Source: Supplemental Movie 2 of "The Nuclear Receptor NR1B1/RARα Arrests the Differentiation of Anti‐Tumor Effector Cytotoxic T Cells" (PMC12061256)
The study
The authors use mice whose T cells lack RARα (RARα-KO) or over-express it (RARα-TG), alongside wild type (WT), to ask what RARα does in CD8 T cells facing tumors. They also make CAR T cells against human CD19 from these mice.

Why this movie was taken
It belongs to a set of eight movies of the in vitro killing assay. Mouse tumor cells expressing human CD19 (B16 melanoma or MC38 colon carcinoma) are seeded in 96-well plates, and WT, RARα-KO or RARα-TG CAR T cells are added. The caption does not say which tumor line, T-cell genotype or ratio is shown here, or whether this is a control without T cells. Single panel, phase contrast, IncuCyte at 10×. A caspase-3/7 reagent marks dying cells; the magenta overlay is probably the software mask of caspase-positive objects (the paper uses a 150 µm² size threshold to exclude dead T cells). One image per hour; printed clock 0 to 2 days. Field 1.75 × 1.29 mm; scale bar 400 µm.

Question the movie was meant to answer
How do the tumor cells and the caspase signal change over time in this well, if at all?

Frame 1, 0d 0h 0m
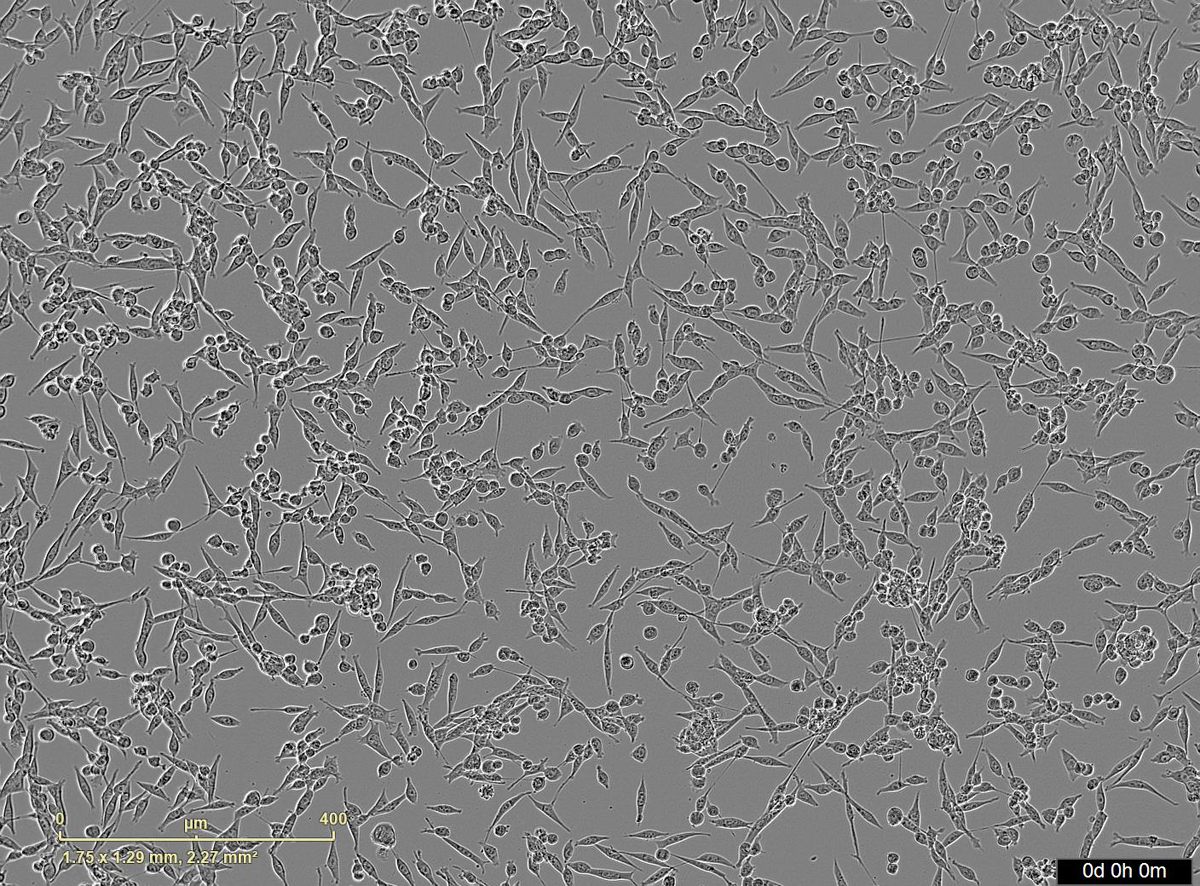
The tumor cells here are living, attached and apparently healthy, and no caspase-3/7-positive object is marked yet. Most are spindle-shaped or branched, with tapered processes that show they have gripped the plate and spread. Others are rounded, singly or in grape-like clumps, which could be cells that are dividing, loosely attached or not yet spread. The elongated form fits B16 melanoma, but does not rule out MC38. Open plastic between cells leaves room for the population to grow.

In this assay, a CAR T cell recognises human CD19 on a tumor cell, forms a synapse and releases perforin and granzymes. Granzyme B, directly or through mitochondria, activates caspases 3 and 7, which cleave the reagent and make the dying cell fluoresce. Slower killing through Fas ligand converges on the same caspases. Comparing T-cell genotypes asks whether RARα alters this capacity.

I cannot identify T cells with confidence: activated T cells are about 8–12 µm across, and many of the round cells look larger, though small ones could hide in the clumps. Effective killing should bring rounding, caspase signal and thinning of the layer; without it, the tumor cells should fill the gaps, with only scattered background death.

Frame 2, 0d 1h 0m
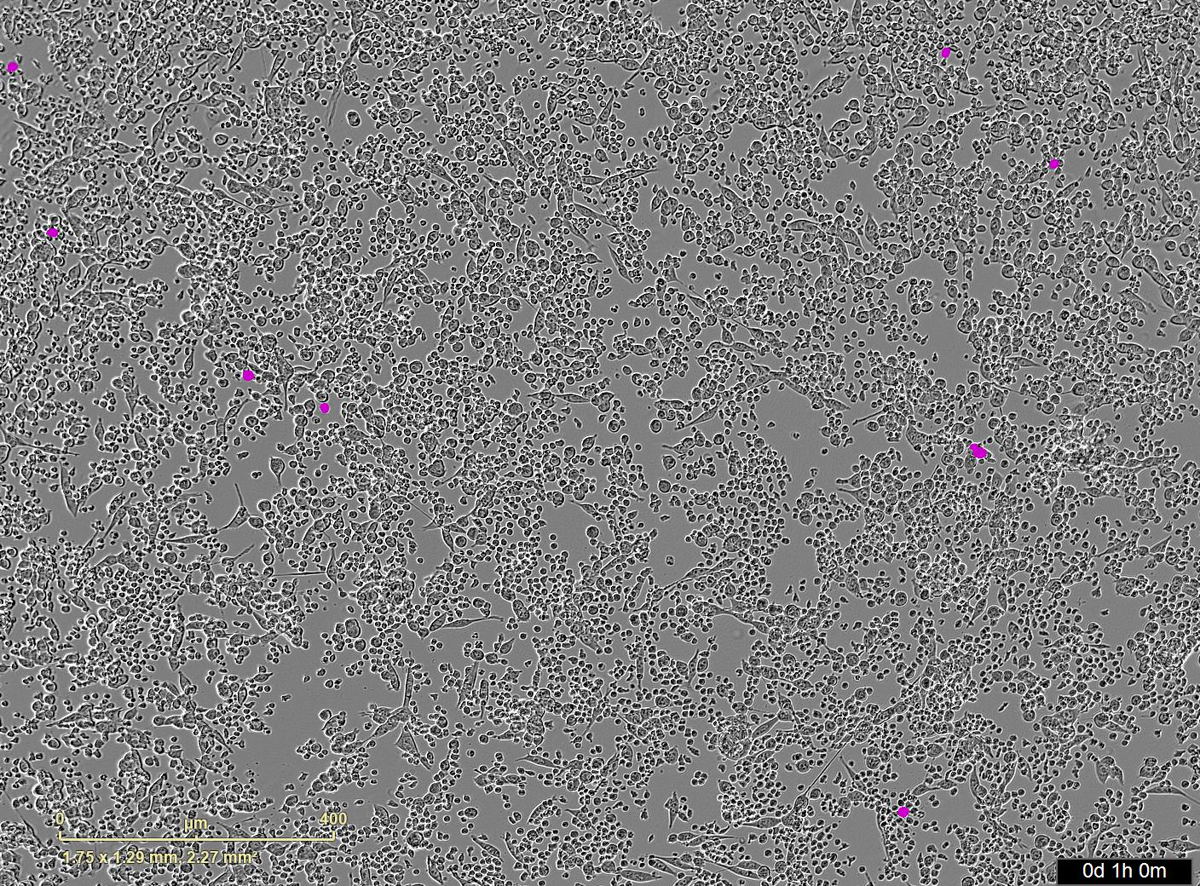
CAR T cells have almost certainly just been added, making the first frame a pre-addition baseline and a no-T-cell control unlikely; the earlier idea that T cells were hidden in the clumps now looks unnecessary. Thousands of round cells about 10 µm across now fill the gaps and crowd against the tumor cells, far too many and too small to have come from tumor division within an hour.

Many tumor cells have meanwhile lost their spindle shape and rounded up, while a minority keep long processes. Cooling or fluid shear during the addition is the likelier cause than cytotoxic attack, because tumor cells of the same form round up just as much by 1 h in a companion well where no T cells are visible.

Eight scattered objects are now caspase-positive, so executioner caspase activity is still rare. The companion well without visible T cells has about five at the same hour, so these are probably background deaths. CAR-driven killing should appear later as a caspase count that rises beyond this background.

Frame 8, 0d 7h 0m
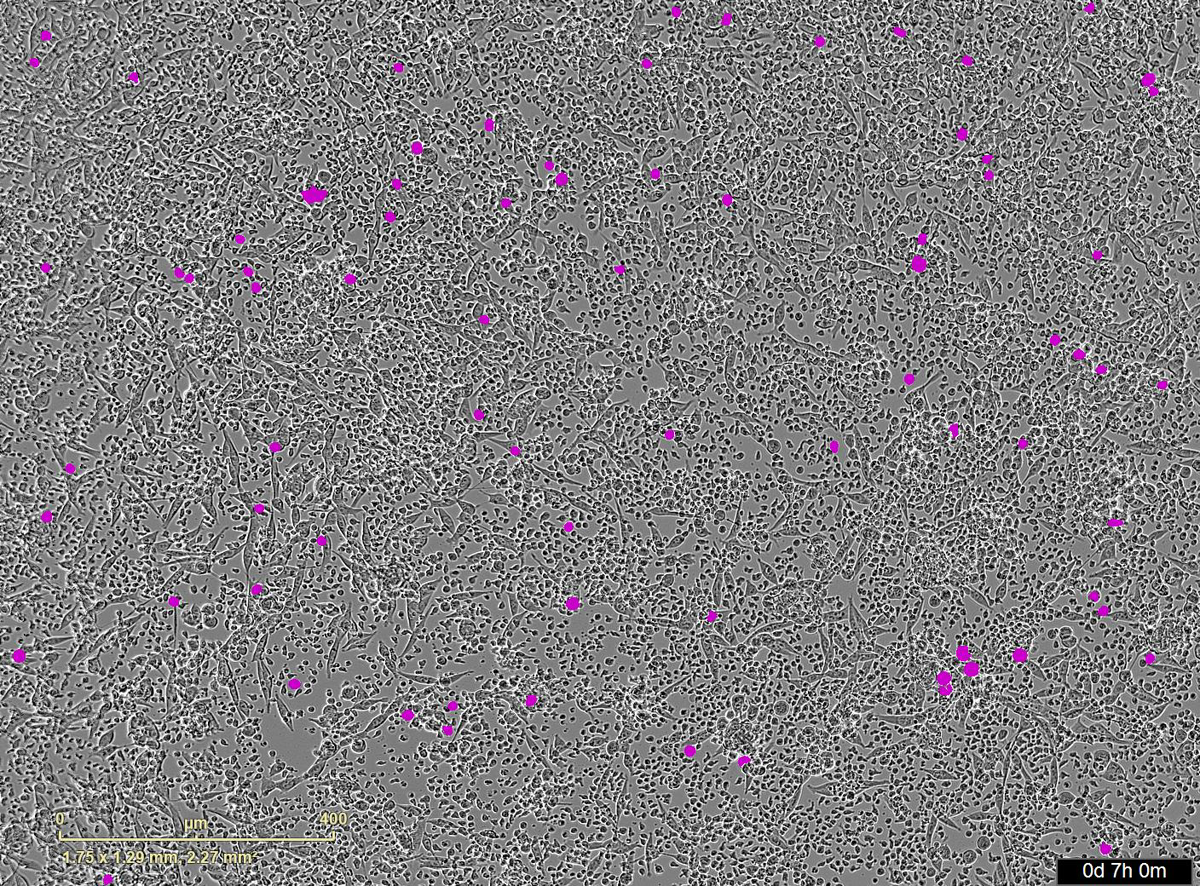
The tumor cells have mostly recovered their grip, while caspase-driven death is beginning to accelerate. Long spindle cells are again common across the well, so the early rounding now looks more like handling stress than cytotoxic attack, which would not be expected to reverse so broadly.

The CAR T cells have spread through the remaining gaps, and many are now small and irregular or tapered rather than round, as crawling lymphocytes are. Some gather in dense clusters over tumor cells, probably through CD19 recognition, although synapses cannot be resolved here.

Caspase-positive objects rise from about eight to roughly seventy, slowly at first and fastest in the last two hours. This fits the delay of searching, granule delivery and caspase activation, or slower Fas killing. Most marks are about 15 µm wide, near the size cutoff, so some may be dying T cells; the larger patches are more likely tumor cells or clumps. Death remains scattered, and the tumor layer has not thinned.

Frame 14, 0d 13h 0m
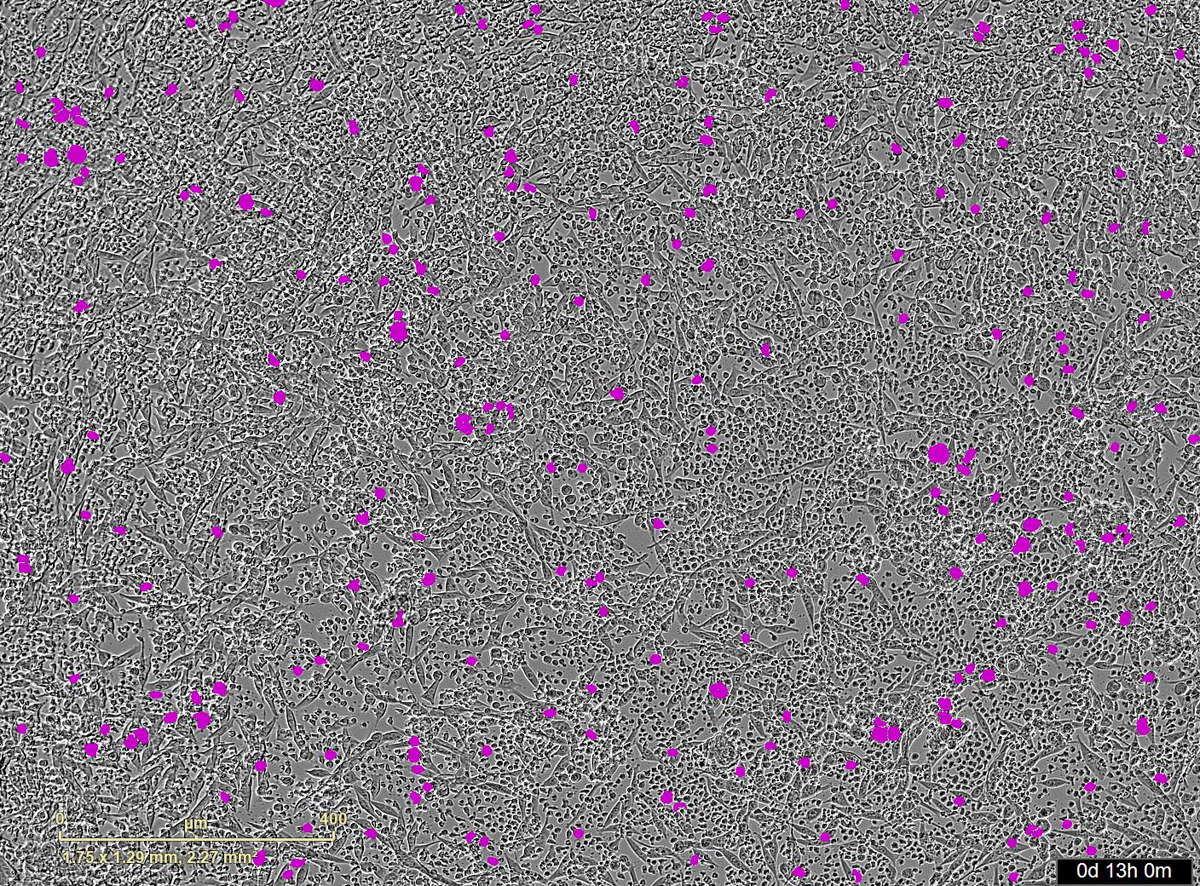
Caspase-driven death is spreading through the well, but the tumor population is absorbing it. Caspase-positive objects rise from about seventy-five to roughly 230, climbing fairly steadily rather than in a burst. Few keep their place from hour to hour, so the count is a snapshot of dying cells, some of which probably drift, break up or lose signal, and it likely understates total deaths.

Most marks are still near T-cell size, so activation-induced T-cell death remains possible alongside CAR-directed killing. The occasional patches of about 25–30 µm fit dying tumor cells or clumps. Beside one, several small marks gather, which could be apoptotic fragments or dying neighbours.

The tumor cells meanwhile remain spindle-shaped and attached, and much of the open plastic present at seven hours has been covered, probably by spreading and division, with T cells also occupying space. Killing, if that is the main source of signal, has not yet thinned the layer.

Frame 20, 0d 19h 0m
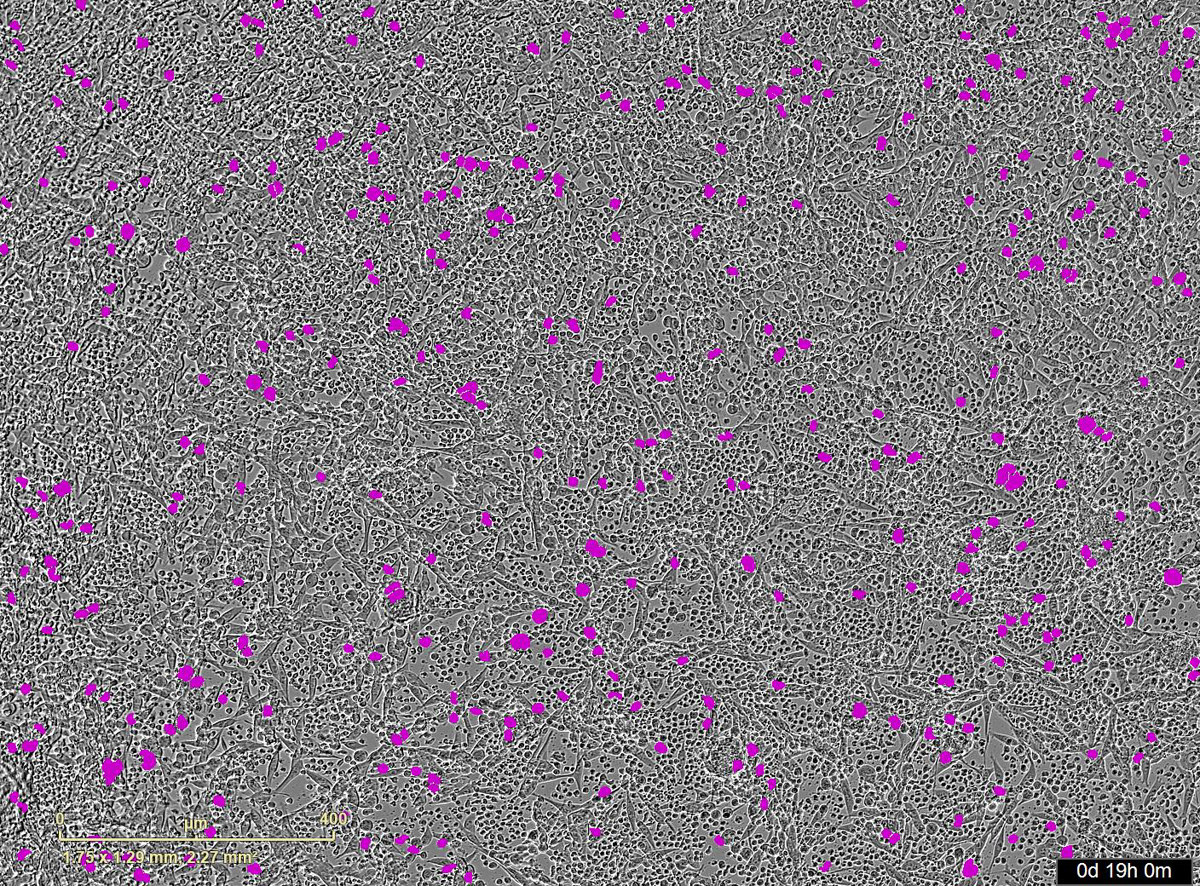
Caspase-driven death keeps accumulating steadily, while the tumor population still holds its ground. Caspase-positive objects rise from roughly 230 to about 330, gaining around thirty in each of the last two hours, so nothing suggests that dying is slowing.

The dying cells now seem to fall into two kinds. A few large patches stay in nearly the same place for four to six hours while changing outline and sometimes gaining small satellites, as attached tumor cells or clumps might while blebbing and fragmenting. Most of the T-cell-sized marks change position hourly, which fits loose bodies or mobile cells, so dying T cells may be inflating the count. This qualifies the earlier note that few marks keep their place: that describes the small ones.

Deaths also gather in loose local groups, perhaps where CAR T cells are concentrated. Spindle-shaped tumor cells nevertheless remain attached throughout, and the remaining gaps are mostly small. In melanoma cells studied elsewhere most single T-cell contacts are survived and several hits are needed to kill (PMC8410835), which could help explain how so many T cells leave the layer intact; continued tumor growth may also offset losses.

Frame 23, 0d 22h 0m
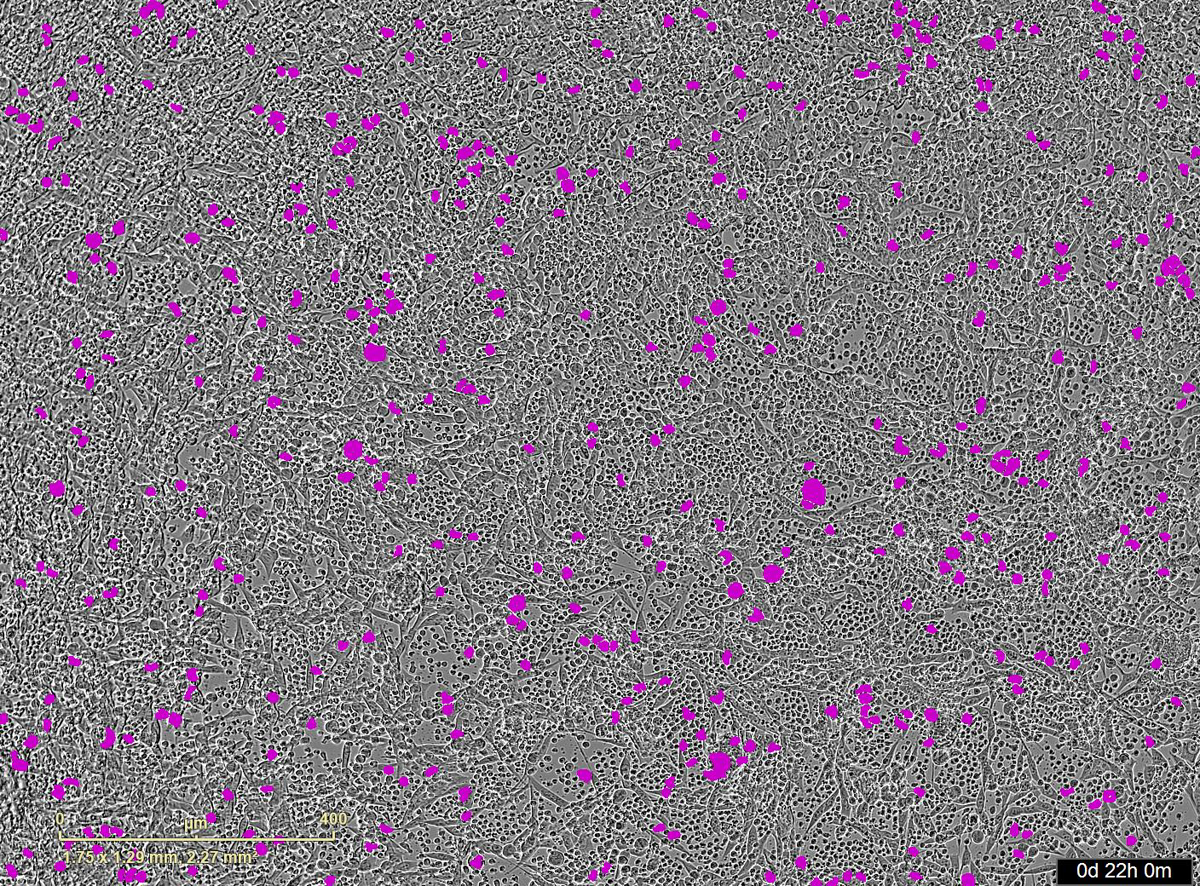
Caspase-driven death is still rising, with about 380 positive objects against 330 three hours ago. Most of the marks are still T-cell-sized and change place hourly, leaving the mix of dying T cells and tumor cells unresolved.

The larger deaths are more informative. One patch that stayed compact until 21 hours has now split into a ring of pieces with satellites nearby, as expected when caspases dismantle the cytoskeleton and an apoptotic cell or clump breaks into bodies. Elsewhere, a patch about 35–45 µm long appeared within the last hour, too large for a typical single rounded tumor cell; it is probably a clump dying together, or one that drifted in. Another large new patch is ringed by small marks, perhaps fragments or T cells dying around a target.

The CAR T cells themselves are changing. Many that were irregular and spread out at 13 hours are now round and lie in close-packed groups between spindle-shaped tumor cells, which fits crowding and perhaps a loss of crawling activity. The tumor cells stay attached, and the small gaps that open and close give no clear net thinning.

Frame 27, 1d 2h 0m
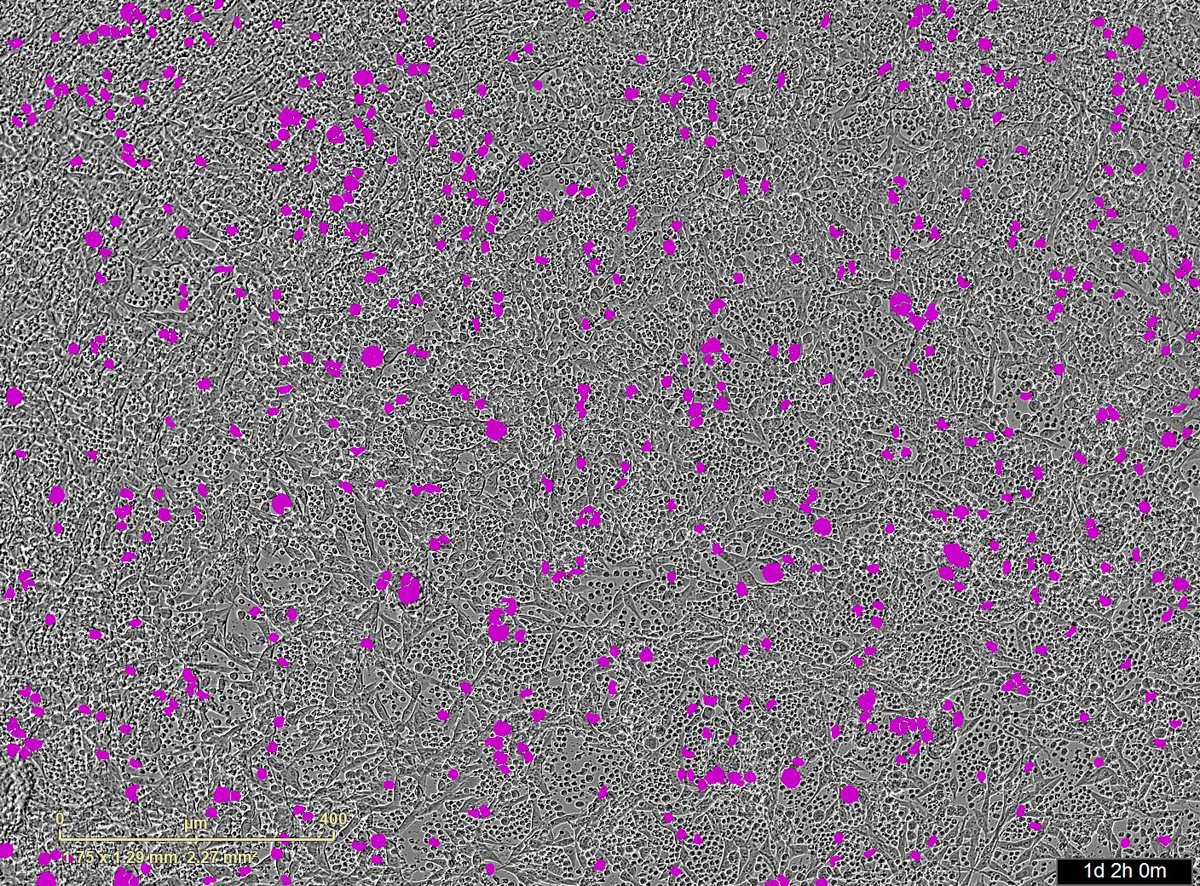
The tumor cells are probably contributing more of the deaths now. Caspase-positive objects rise from about 380 to roughly 450, while patches wider than about 22 µm, too large for a typical single T cell, climb from about forty-five to seventy-five. This would fit cumulative CAR T attack, perhaps with granzyme or Fas signals building up over repeated contacts, though clumps of dying T cells could also form large patches. In a companion well with no visible T cells, only about twenty objects are positive at 24 hours, so most of the signal here probably depends on the T cells, as their victims or as the T cells themselves dying.

The dying cells follow different courses. A few large patches hold their place throughout, suggesting attached or trapped corpses. Another, ringed by small marks at 22 hours, survives for about three hours, then becomes a row of smaller pieces, consistent with apoptotic fragmentation. The 35–45 µm patch had shrunk to smaller pieces by 23 hours and then disappeared, favouring a loose clump that broke up or drifted away.

Spindle-shaped tumor cells still stretch through the layer, and several gaps have narrowed, so survivors are probably still replacing or covering losses.

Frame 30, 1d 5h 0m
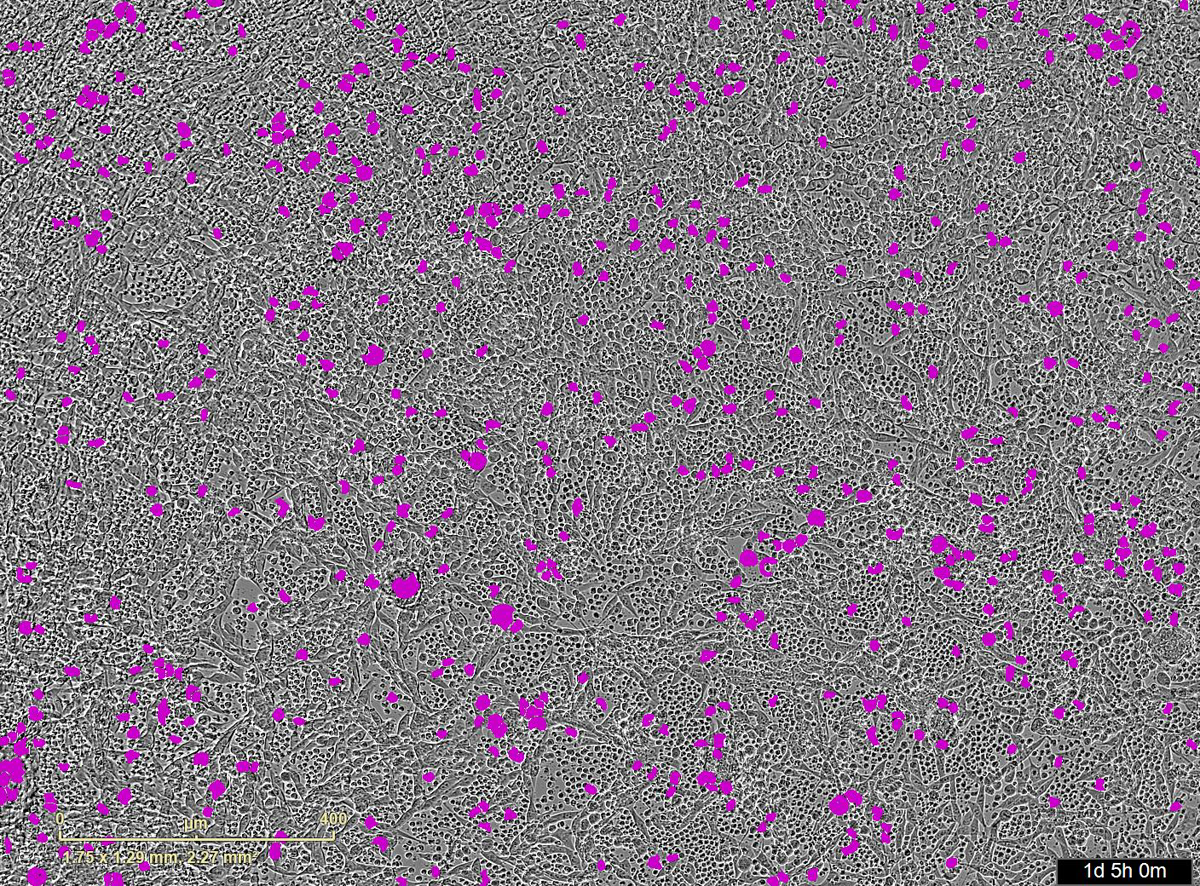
Caspase-driven death rises only a little over these three hours. Positive objects go from about 450 to nearly 500 and back to 470, and patches too large for a single T cell from about 75 to 80, so the earlier suggestion of a growing tumor-cell share gains little support. New deaths are partly balanced by those that fade, fragment or drift away.

The large deaths last for different lengths of time. Two patches among the spindle cells persist throughout, one of them merging with its satellites. The other lies inside a dark, compact clump that was there long before it became positive, so this is a clump dying in place. Elsewhere a patch, solid at first, gains a dying neighbour by 27 hours, becomes a hollow ring at 28 and has broken open by 29, probably as contents leak and the signal fades unevenly. A fourth breaks into pieces within an hour and is then lost.

The CAR T cells are slowing: packed groups of round cells now keep more of their arrangement from hour to hour. Spindle cells still interlace between them, and the tumor layer shows no clear net loss.

